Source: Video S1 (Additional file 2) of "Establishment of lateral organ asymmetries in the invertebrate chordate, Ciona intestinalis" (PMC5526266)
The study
The authors examine how left/right differences in the heart and endodermal organs arise in the tunicate Ciona (Ciona robusta / C. intestinalis type A). They use drugs and removal of the chorion, the envelope around the embryo, to test what left/right patterning depends on.

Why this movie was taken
To compare the behaviour of whole living embryos with and without omeprazole, an inhibitor of the H+/K+-ATPase ion pump. Left panel: embryo in DMSO (solvent control). Right panel: embryo in 40 µM omeprazole. Treatment began at the early neurula stage (stage 14), just before filming. The embryos appear to be still inside their chorions. The images look like ordinary transmitted light with no fluorescent marker; the paper does not describe the imaging set-up. The file has 356 frames. Frame interval, total duration and scale are not given, and no clock or scale bar is visible in the first and last frames.

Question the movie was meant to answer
How do the position, orientation and shape of the embryo within the chorion behave over time, and do the two panels differ?

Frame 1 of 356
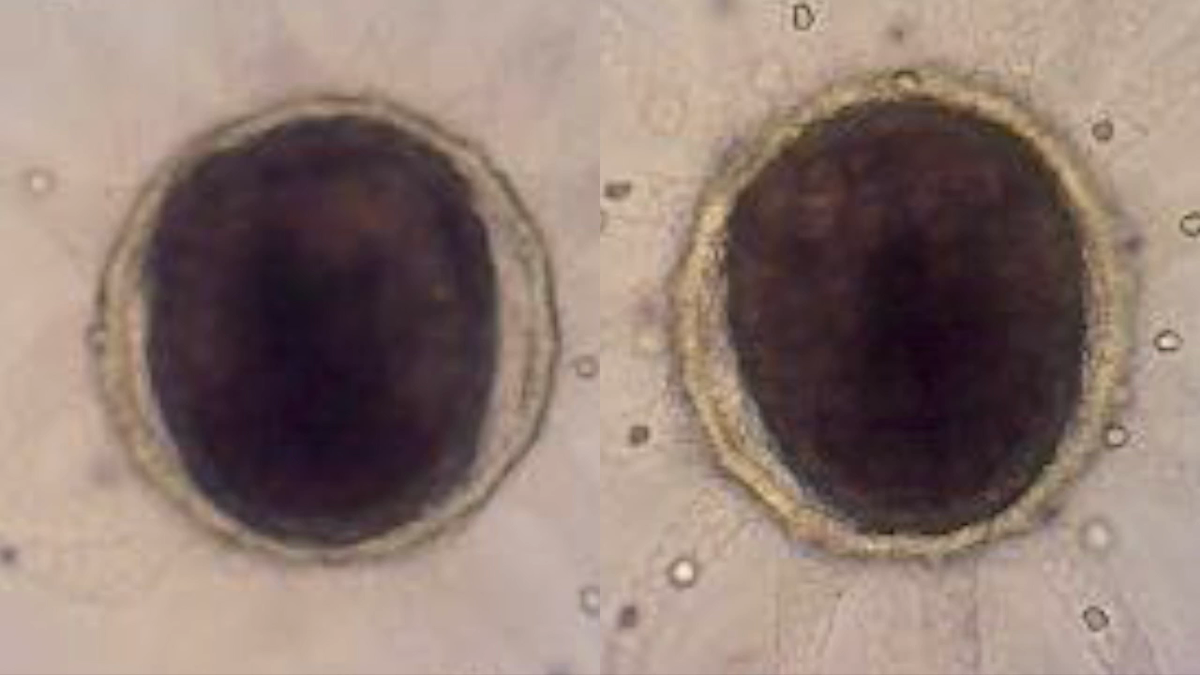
Each panel holds a *Ciona* embryo inside its chorion, the acellular envelope that normally carries follicle cells outside and test cells in the fluid-filled perivitelline space within. The faint radiating processes outside the chorions are probably follicle cells. At early neurula the neural plate is beginning to fold into a tube; later the body lengthens and a tail extends.

In another ascidian, *Halocynthia*, epidermal cilia rotate the neurula within its envelope until it settles left side down, and contact with the envelope is thought to promote left-sided Nodal expression. That makes the chorion a possible source of left/right information. The experiment asks whether blocking the H+/K+-ATPase, which exchanges protons for potassium across membranes, changes how the embryo moves, settles or changes shape.

Both embryos are still compact and tailless, as expected near stage 14. Each is a slightly elongated ovoid that nearly fills its chorion, leaving a narrow space that is uneven around the body. The control has a shallow indentation along one flank, while the omeprazole embryo narrows toward one end; this could reflect viewing angle as much as treatment. Dense, probably yolk-rich cells block the light, so neither the neural plate nor the body axes can be identified confidently. A single frame cannot show rotation, so this is the baseline.

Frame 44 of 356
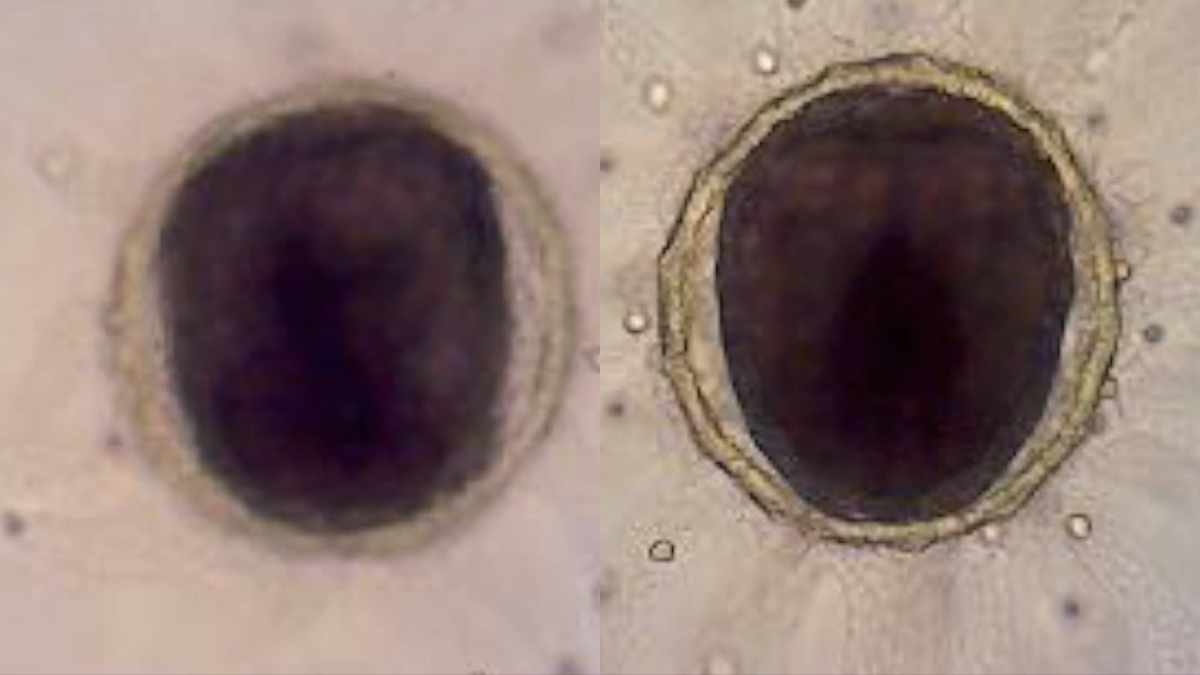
Neither embryo rotates appreciably within its chorion, so any ciliary spinning like that described in *Halocynthia* is not evident here. The omeprazole embryo is probably continuing neurula shaping. Its outline becomes more evenly egg-shaped, with fluid-filled gaps on both sides of the narrower end, while a transverse band becomes distinct near the broad end. The outline's long axis tilts by about 10 degrees as this happens, which reshaping alone could produce in so round a body. In ascidian neurulae, neural folding and convergence of axial tissues lengthen and narrow the body. It is tempting to call the narrow end the future tail, but the dense central wedge widens toward that same end. If the wedge is yolk-rich endoderm, which is bulkiest in the trunk, the narrow end would be the trunk instead, so the poles stay unassigned.

The focus changes abruptly midway through the interval, so part of the apparent reshaping may be a different optical plane or a slight tilt. The control keeps its blunt, squarish profile and shows less internal detail, partly because its focus softens. At this point, the panels do not establish a drug effect; viewing angle and small stage differences remain plausible explanations.

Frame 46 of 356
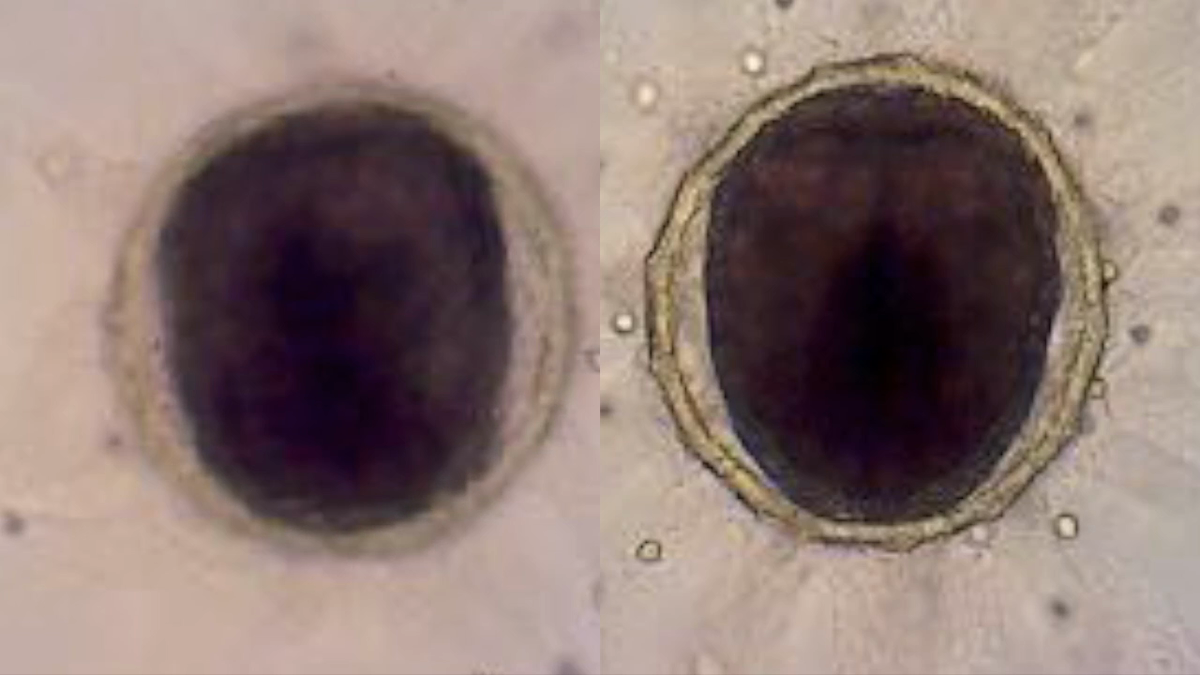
Neither embryo visibly turns, moves within its chorion or changes shape over this short interval. The omeprazole-treated embryo is displaced together with its chorion and the particles outside it, so the whole preparation moved and the embryo itself did not. Within the envelope, its narrower end keeps the same orientation, and the transverse band and central wedge stay in register with the body.

A brief focus change softens the wedge and alters the apparent width of the fluid-filled gaps, and both recover when focus returns. This strengthens the earlier caution that some of the apparent reshaping came from a different optical plane, although the egg-shaped outline itself persists. The control keeps its blunt profile and its position in the perivitelline space. Neurulation is probably continuing in both embryos, but too slowly to register here, and nothing in this interval separates drug from solvent.

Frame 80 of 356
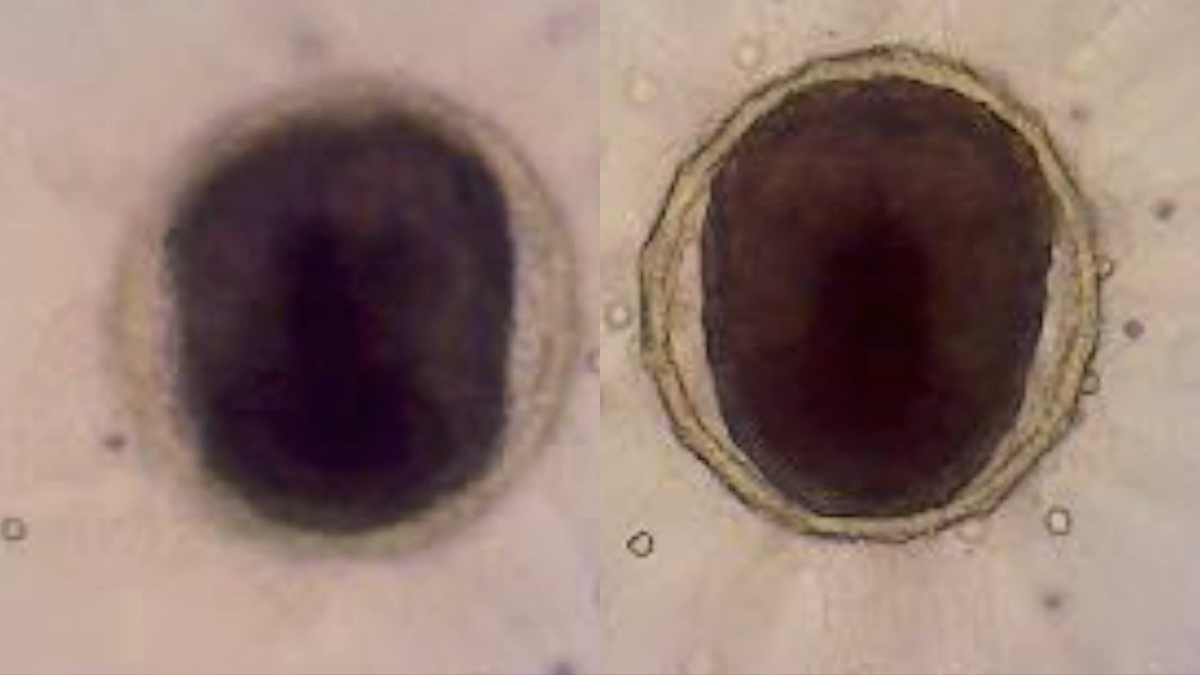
Both embryos are probably still neurulating, with the body slowly narrowing and its axial tissue consolidating, and neither turns within its chorion. The control's flanks straighten and its perivitelline gap widens slightly on one side, while a dense midline column gradually becomes clearer, broadening toward one end. It resembles the central wedge in the omeprazole embryo, so this feature probably belongs to normal anatomy and is not a drug effect. It may be a thicker, yolk-rich stack of axial tissue, but no tissue can be identified through such an opaque body.

The omeprazole embryo's flanks also straighten modestly and the gap beside one flank lengthens, with the narrower end still pointing the same way. Its wedge looks broader and its transverse band fainter at the end, but exposure changes then, so I would not read that as tissue movement. The control is also softly focused, so its small narrowing is tentative. So far the two embryos look more alike, with no evidence that omeprazole blocks early shaping.

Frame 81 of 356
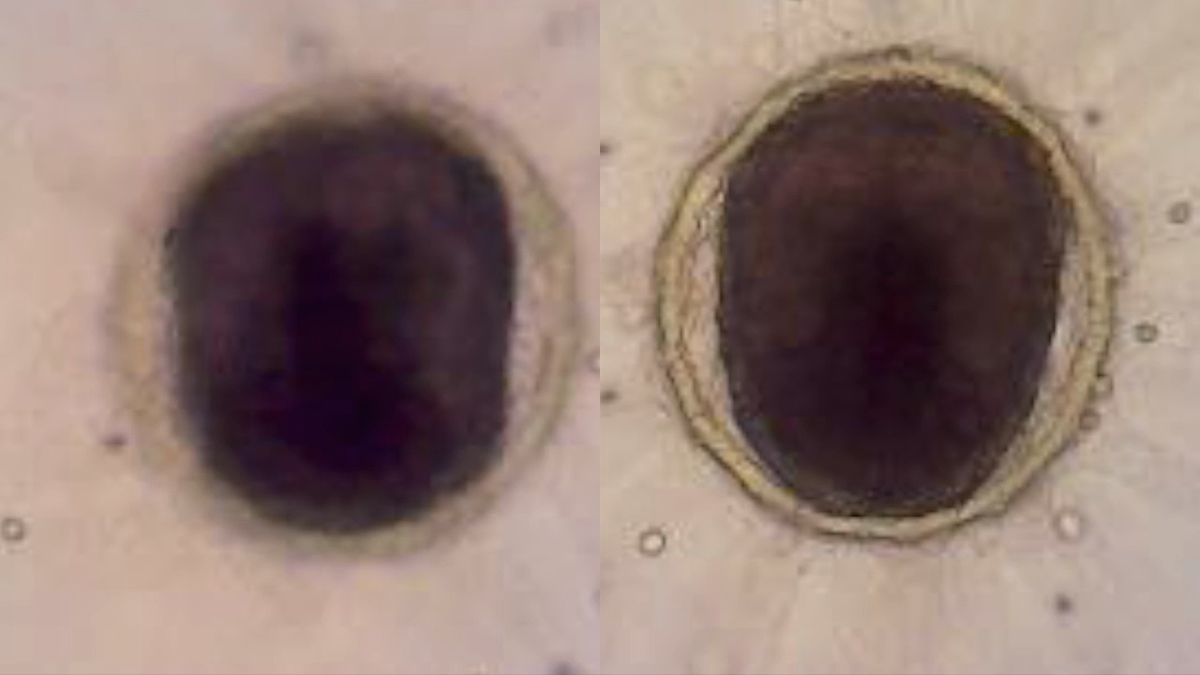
Neither embryo visibly rotates, and neither shows a shape change that I would assign to morphogenesis in this single-frame step. The omeprazole embryo shifts sideways with its chorion and most of the surrounding particles, so most of this is movement of the preparation, not ciliary or muscular movement by the embryo. Its narrower end keeps the same heading, and the central wedge stays aligned with the body axis.

The focal plane changes at the same moment. The chorion loses its faceted outline, granular material shows in the perivitelline gap along one flank, and the wedge looks narrower and more diffuse. A real rearrangement of axial tissue would be gradual, so this supports the earlier decision not to read the wedge's breadth as tissue movement. A very slight tilt within the chorion cannot be excluded. The control is unchanged, and the step offers no evidence of a drug effect.

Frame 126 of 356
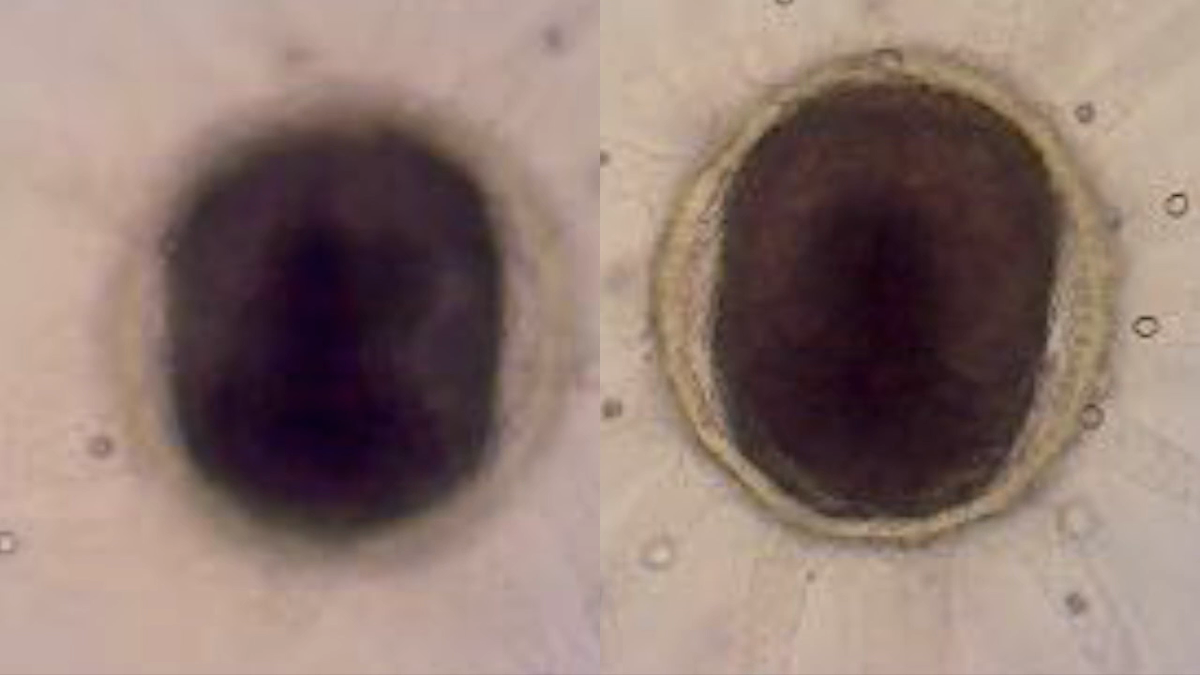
Both embryos are probably still in slow neurulation, with cells drawing toward the midline, and neither turns within its chorion. The control's length and mid-body width stay essentially the same, and soft focus limits how well its edge can be followed. Its dense midline column keeps its heading and stays near the middle of the body throughout, which argues against rotation around the viewing axis and against a large roll about the long axis.

The omeprazole embryo changes more in outline: its middle slims by a few percent while its narrower end becomes blunter, so the egg shape gives way to a more even oval. Its wedge becomes a slimmer, more defined column, closer to the control's. Focus changes here too, exposing more granular material in the perivitelline gap, so these differences may be partly optical. In ascidians generally, the neural plate rolls up while notochord precursors converge and intercalate below it; either could contribute to a midline density, but neither can be resolved here. With no tail yet in either embryo, the interval gives no sign that omeprazole halts early shaping.

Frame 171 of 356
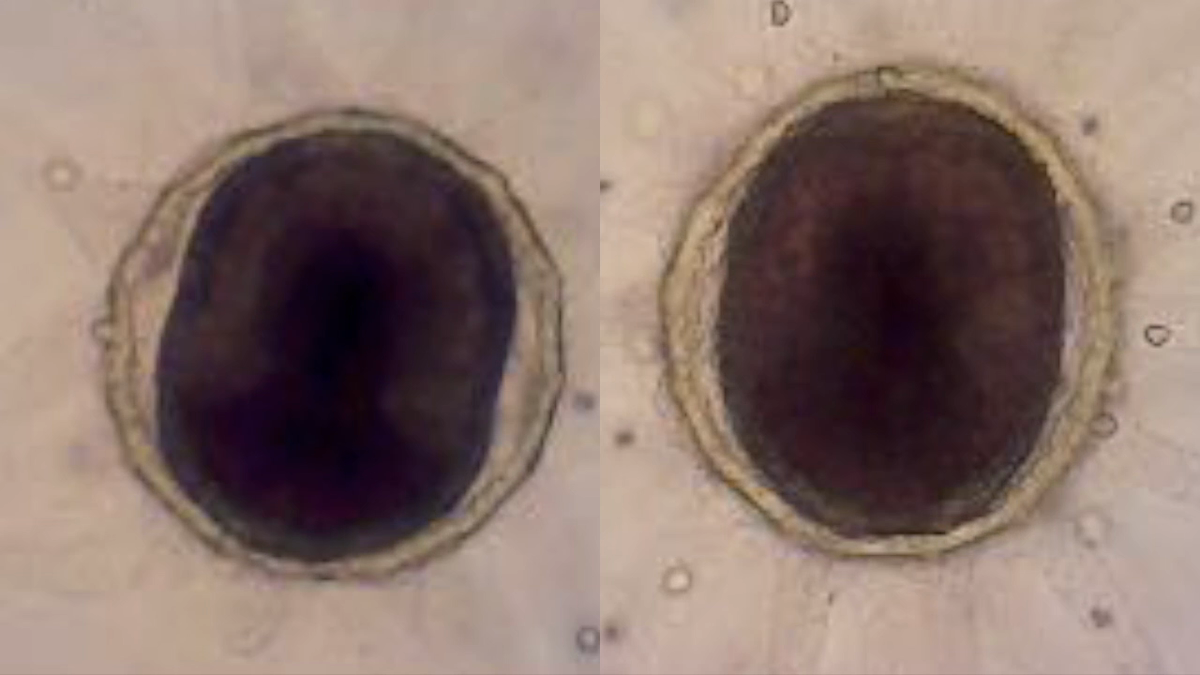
The control embryo begins to turn inside its chorion, the first clear movement of a body inside its envelope in this movie. Its long axis leans by about 12 degrees, almost all of it in the second half of the interval, as the blunter, less dense end swings to one side. The perivitelline gap widens along the upper part of one flank and the lower part of the other, while a small bump on the chorion stays put. Near the end, fine surface texture also starts to slide across the body toward one flank, the first sign that the embryo is rolling about its long axis. The sharper focus came earlier, so it does not explain either change.

In *Halocynthia*, epidermal cilia roll the neurula about its long axis, so the roll fits that behaviour better than the lean does; cilia are not visible here. The density is still a nearly symmetrical keyhole, a midline column on a broad base, which suggests a dorsal or ventral view. The flank dips that skew the outline are no deeper than those present at the start, so they do not yet mark a trunk-tail boundary.

The omeprazole embryo keeps its heading, its smooth oval outline and its surface pattern; small differences in its gaps accompany focus changes. The panels now diverge, but chance differences between single embryos could explain that as well as the drug.

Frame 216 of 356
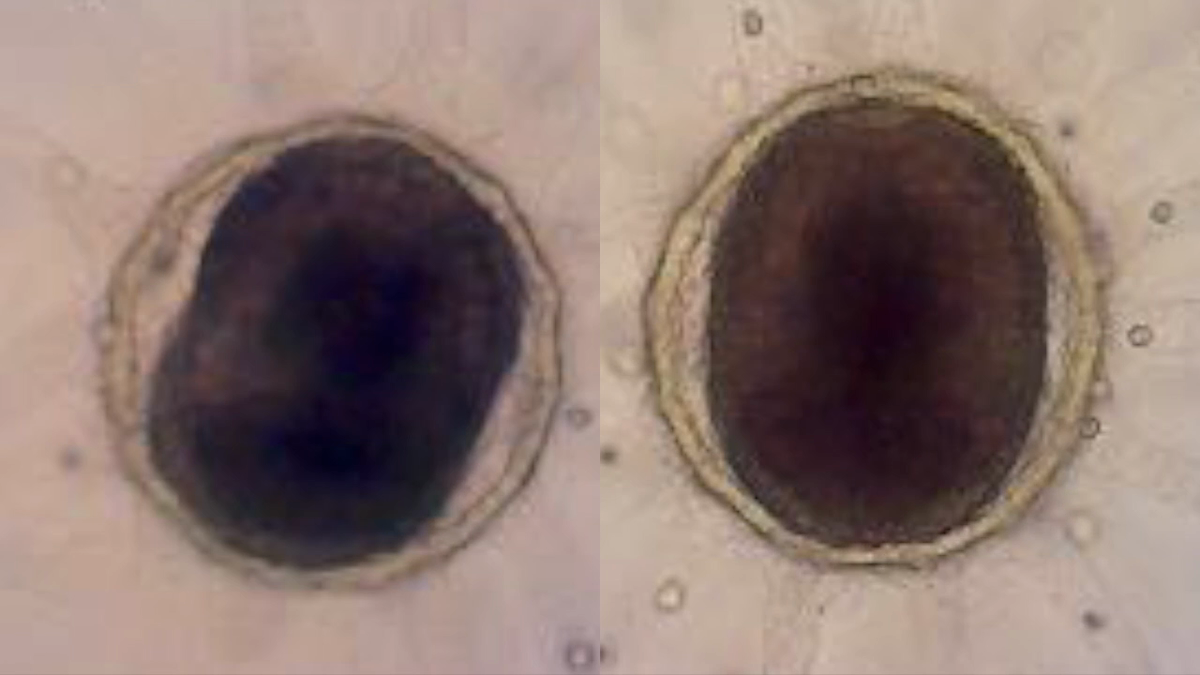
The control embryo rolls about its long axis while it goes on leaning. Fine surface texture slides steadily across the body toward one flank, and the dense midline column drifts the same way, so the symmetrical keyhole gives way to a lopsided pattern: two unequal masses displaced to one side, with a paler area beside the opposite flank. The body also looks about 5% narrower across its middle, as expected if a more lateral side is coming into view. The long axis leans a further 8 degrees or so, enlarging the perivitelline gaps on diagonally opposite sides while the chorion keeps its position.

This is the kind of movement described as neurula rotation in *Halocynthia*, where epidermal cilia drive it; cilia remain unseen here, and the torque could have another source. The dip in the paler flank deepens a little, but only to about 2% of the body's width, so it is not yet a waist between trunk and tail. The redistribution of density is better explained by turning than by yolk-rich tissue being partitioned.

The omeprazole embryo keeps its heading and evenly oval, unnotched outline, its midline column stays central, and its small drift is shared with the chorion. The divergence between panels is therefore mainly one of rotation, which the drug, stage or chance could explain in single embryos.

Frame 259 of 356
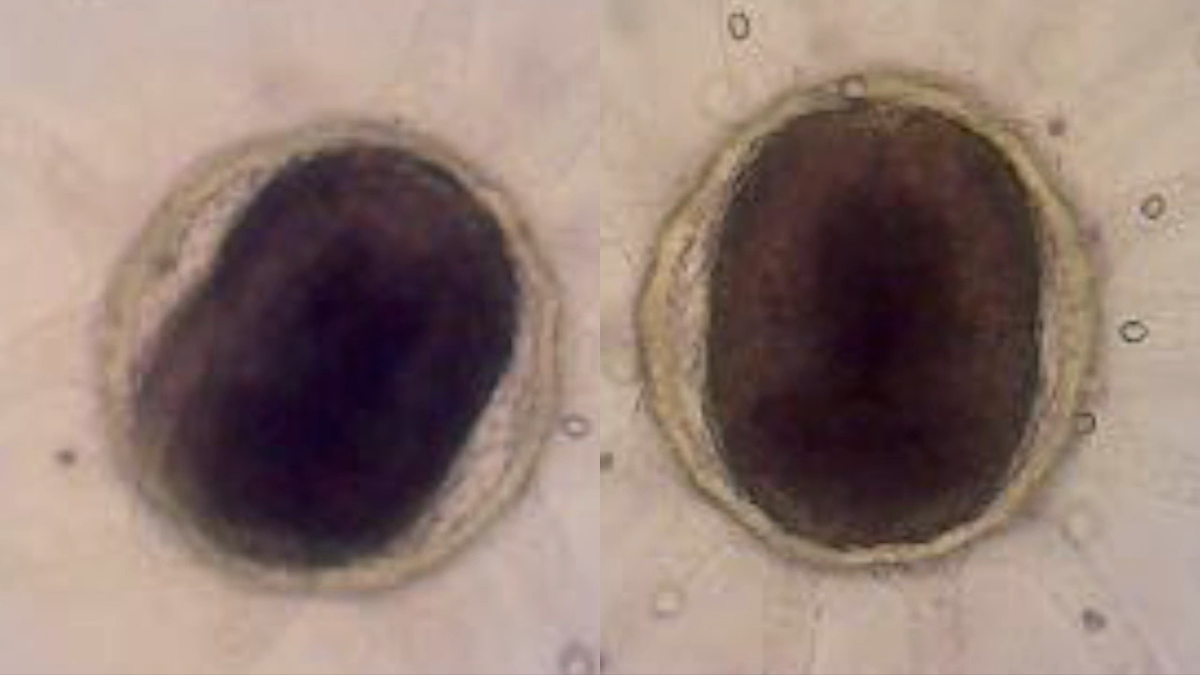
The control embryo keeps rolling about its long axis, in the same direction as before, and passes through a side view. Surface texture streams across the body toward one flank, faster than earlier; the density near the less dense end reaches that flank partway through the interval, when the body looks narrowest, then starts to return toward the middle. Texture on the facing surface does not reverse, so this density is probably being carried round to the far face. The two masses and the paler area between them blend into one broad oblique density, partly through the turn and partly through softening focus.

The long axis also leans a further 8 degrees or so, and the perivitelline gap along the lower part of one flank widens, while a small particle at the chorion's edge stays put. The shallow concavity of the upper flank varies as different sides come into profile, so its depth cannot be read as bending alone. Epidermal cilia could supply the slow torque, as in *Halocynthia*, but remain unseen.

The omeprazole embryo keeps its heading and smooth oval outline. Its surface texture creeps toward one flank by only a few degrees of roll at most, and its central column with a broader base becomes clearer, resembling the control's earlier view. Reduced turning under the drug or chance could explain the difference; the shared pattern gives no strong reason to infer slower development.

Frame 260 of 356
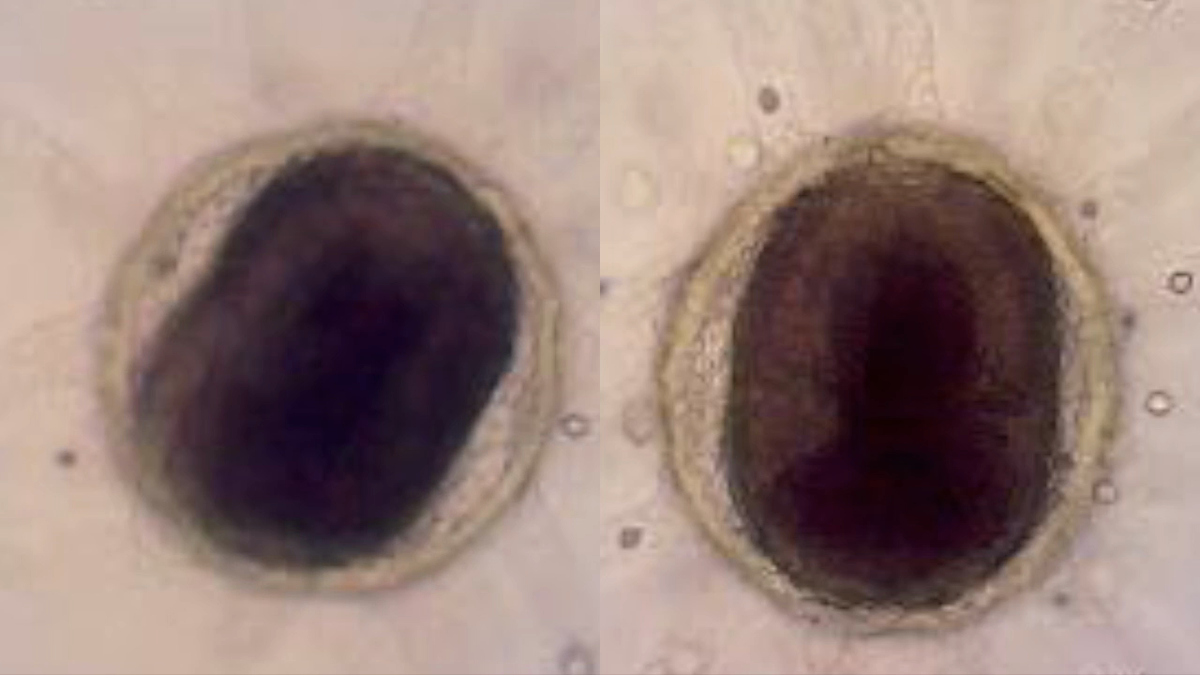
Neither embryo visibly turns or changes shape in this single-frame step. The omeprazole embryo shifts together with its chorion and the surrounding particles, so the preparation moved and the embryo itself did not. Its long axis keeps its heading, and its oval outline and flanking perivitelline gaps are nearly unchanged.

The dense midline column now stands out against paler flanks and broadens into a mass at one end. Tissue could not rearrange this far in one frame while the outline stayed fixed, so the new contrast comes from focus and exposure revealing existing anatomy. The density could be yolk-rich endoderm, broader in the trunk and narrower toward the tail, or overlapping axial tissues. Its rough symmetry about the long axis suggests a dorsal or ventral view, which fits an embryo that has not rolled.

The control keeps its oblique lean and one-sided concavity. The contrast between panels therefore persists, but this step does not clarify its cause.

